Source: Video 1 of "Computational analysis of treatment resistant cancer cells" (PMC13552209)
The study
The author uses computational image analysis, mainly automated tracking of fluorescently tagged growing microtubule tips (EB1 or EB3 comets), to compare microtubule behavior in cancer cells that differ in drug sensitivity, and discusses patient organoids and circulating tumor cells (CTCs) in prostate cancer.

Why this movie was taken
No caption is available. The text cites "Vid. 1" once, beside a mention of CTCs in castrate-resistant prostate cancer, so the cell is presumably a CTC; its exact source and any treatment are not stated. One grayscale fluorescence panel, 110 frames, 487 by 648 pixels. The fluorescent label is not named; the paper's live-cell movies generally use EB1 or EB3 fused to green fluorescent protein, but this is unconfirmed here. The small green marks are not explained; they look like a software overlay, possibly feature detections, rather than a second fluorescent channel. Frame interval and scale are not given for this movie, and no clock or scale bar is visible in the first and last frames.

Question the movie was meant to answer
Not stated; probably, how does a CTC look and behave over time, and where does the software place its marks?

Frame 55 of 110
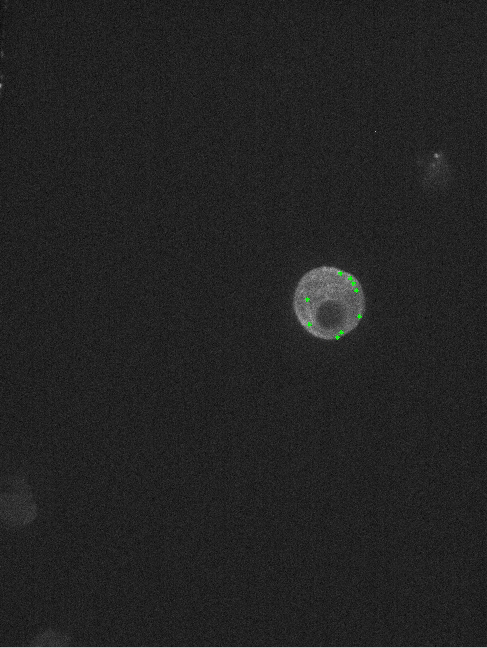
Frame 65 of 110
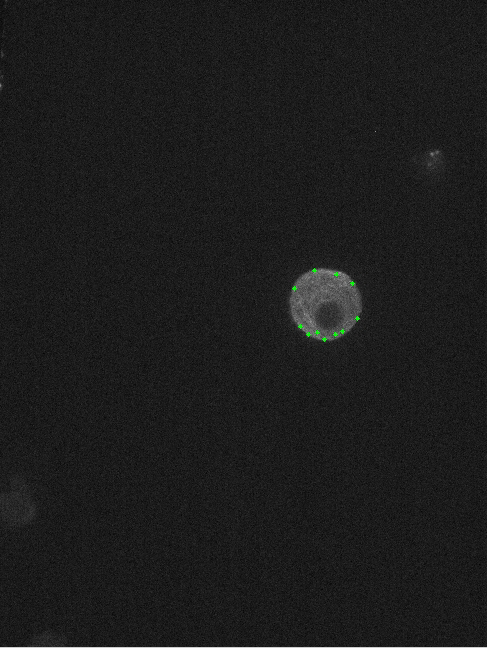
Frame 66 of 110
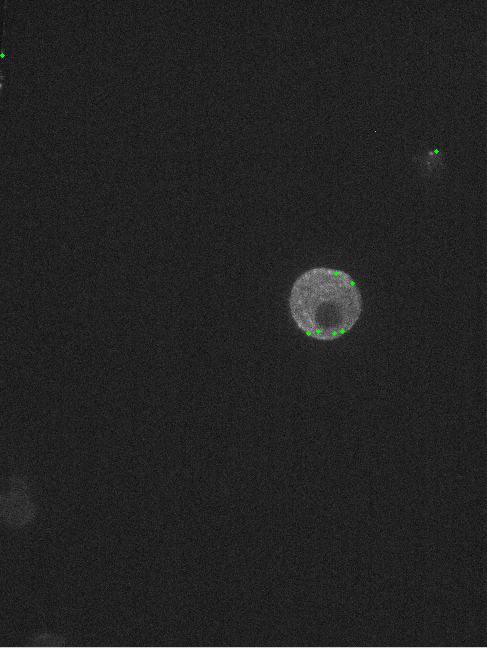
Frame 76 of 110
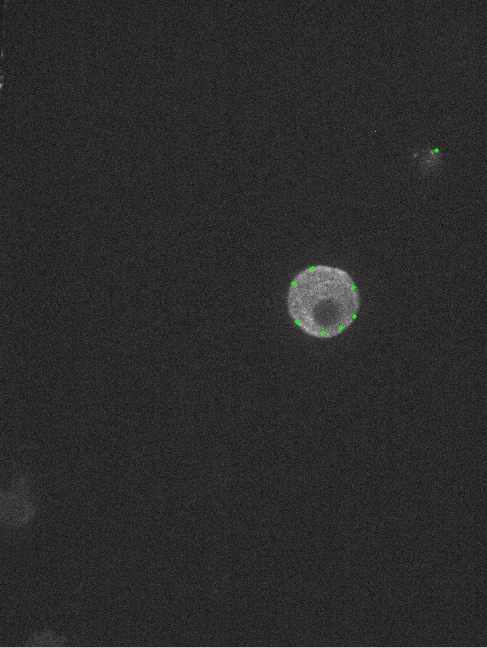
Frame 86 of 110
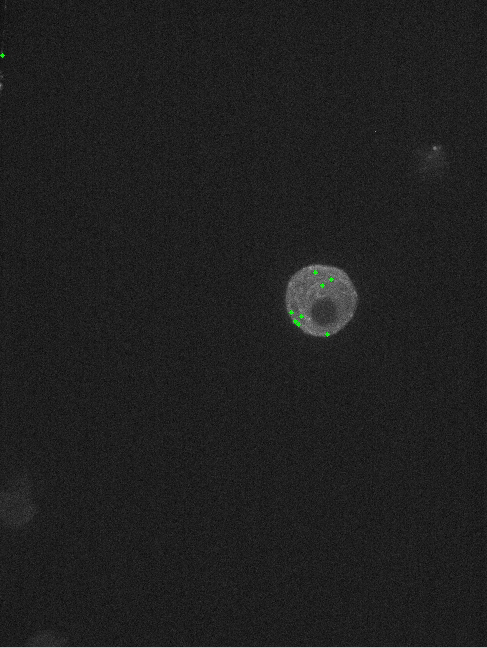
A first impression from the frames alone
Two label spots use the same curved path beneath the cortex, one after the other. A marked spot with brighter label trailing behind it slides round the dark region for more than two fifths of the cell's diameter (about frames 45 to 88), at roughly one percent of the diameter per frame. It ends at the rim. A second bright patch then follows the same route in the same direction (about frames 94 to 110). This is the longest directed motion in an otherwise nearly frozen label pattern, and whole-cell rotation does not explain it. Reuse of one path suggests a bent microtubule or bundle that guides later plus ends. Cargo on that track is the main alternative. In a rounded, unattached cell this would be a guided cortical growth lane.

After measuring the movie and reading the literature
One spot glides beneath cortex; second only starts
In one round, presumed tumor cell, one chain of software marks moves nearly half the cell's width beneath the cell surface, and a later bright streak covers about the first third of that route before the movie ends, which fits ordinary microtubule-tip growth and does not show a dedicated growth lane.

What is missing comes first. The label, scale, frame interval and attachment of this cell are not stated, the overlay hides the tip pixels, and no other movie shows a rounded cell. Guidance along a track cannot be tested here. One test that could be run went against the claim: a blind search for slanted lines in the greyscale does not single out the first event.

The movie shows one round cell with a dark, off-centre, probably nuclear region and green marks that look like software detections. With cell drift removed, marks lie near one advancing line in 40 of 44 frames from 45 to 88. They cover 36 px, 49% of the diameter, and end at the rim. Rotation is only about 6 degrees, leaving 33 px. The route is nearly straight. Before derotation, unmasked pixels are brighter after passage than before by 0.12, against at most 0.088 on 43 control paths. This evidence is softer than it looks. Unguided linking broke the run, with a longest piece of 12.8 px; the full chain used hand-placed anchors, and its speed is uneven. After derotation, slow brightness changes along the route are as large as the step, without a comet-like decay.

The second event is partial. From frame 94 a streak near the start of the route lengthens the same way for about 12 px, a third of the route. The peak lingers near 17-18 px, a separate one appears at 26 px, and by frame 110 the brightest point is back at 17 px. Its score beats the controls, but the window was chosen afterwards and a neighbouring path scores nearly as well. The overlap with the first path was judged by eye.

So the count is one full run and one partial run in one cell, and no completed reuse. The likeliest biology is ordinary microtubule growth in the gap between the dark region and the cortex. Regrowth of one microtubule, two microtubules confined to one gap, guidance by a bundle, cargo, or fluctuating lumps all remain possible, especially for the second event.

The paper does not describe this motion in the passages read; its figures and supplements were not available to open. Its tracking method expects shortening along the recent growth track until rescue, and guidance along existing microtubules is known from fly neurons. A crude count found one reused path in three spread-cell movies. Only the setting would be new.

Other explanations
1. Brightness fluctuation in a crowded bright strip with detections hopping between lumps (about 25% for the first event, about 45% for the second). For: failed blind search, broken unguided linking, slow brightness changes as large as the step, two separate peaks at arc 17 and 26 in the second event. Against: 40 of 44 frames lie near one advancing line, step above 43 controls, second streak score above its controls.
2. Vesicle or other cargo on a microtubule (about 10%). For: label unconfirmed. Against: brightness stays up after passage rather than a compact moving spot. Not excluded.
3. Whole-cell rotation as the full cause (under 5%): it accounts for only about 3 px of 36. Out-of-plane roll was not measurable.
4. Microtubule or bundle bending or moving into focus (about 5-10%). For: brightness stays up. Against: the edge advances along one narrow line.
5. Within the growth reading: regrowth of one microtubule, two microtubules confined between the dark region and the cortex, or guidance by an existing bundle. The movie does not separate them.

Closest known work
Nearest opened: PMC7394546 (passages). EB1-GFP comets in fly neuron somata turn and are guided along pre-existing microtubules, dependent on kinesin-2. Same: plus ends following one another's tracks in a cell body. Differs: many comets and a genetic test there; one cell, one and a third runs, and no test here. 
PMC13552209 (source, opened in part): expects shortening along the recent growth track and then rescue, so regrowth on one line. 
PMC4891134 (opened, keyword search only): tethered free-floating breast tumor cells; none of the EB1, comet, plus-end or cortex words matched. 
Abstracts only: PMC4467435, microtentacles in detached cells; PMC6678703 and PMC11285727, platelet cytoskeleton, the latter naming the marginal microtubule band. 
Left as new: only the setting, a single rounded presumed CTC. No paper on repeated cortical paths in CTCs was found in ten title/abstract searches or fewer, which is not proof of absence.

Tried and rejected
Whole-cell rotation as the full cause of the first event: rejected, about 3 px of 36. Repeated frames: none. Reverse movement on the strip in frames 10-35: mostly whole-cell rotation of about 15 degrees. Blind greyscale search as independent proof of the first event: failed. Unguided mark linking of the full run: failed. Hand-placed kymographs in Videos 2, 5, 6: inconclusive. Path-reuse count in those movies: 1 pair, too few to use.

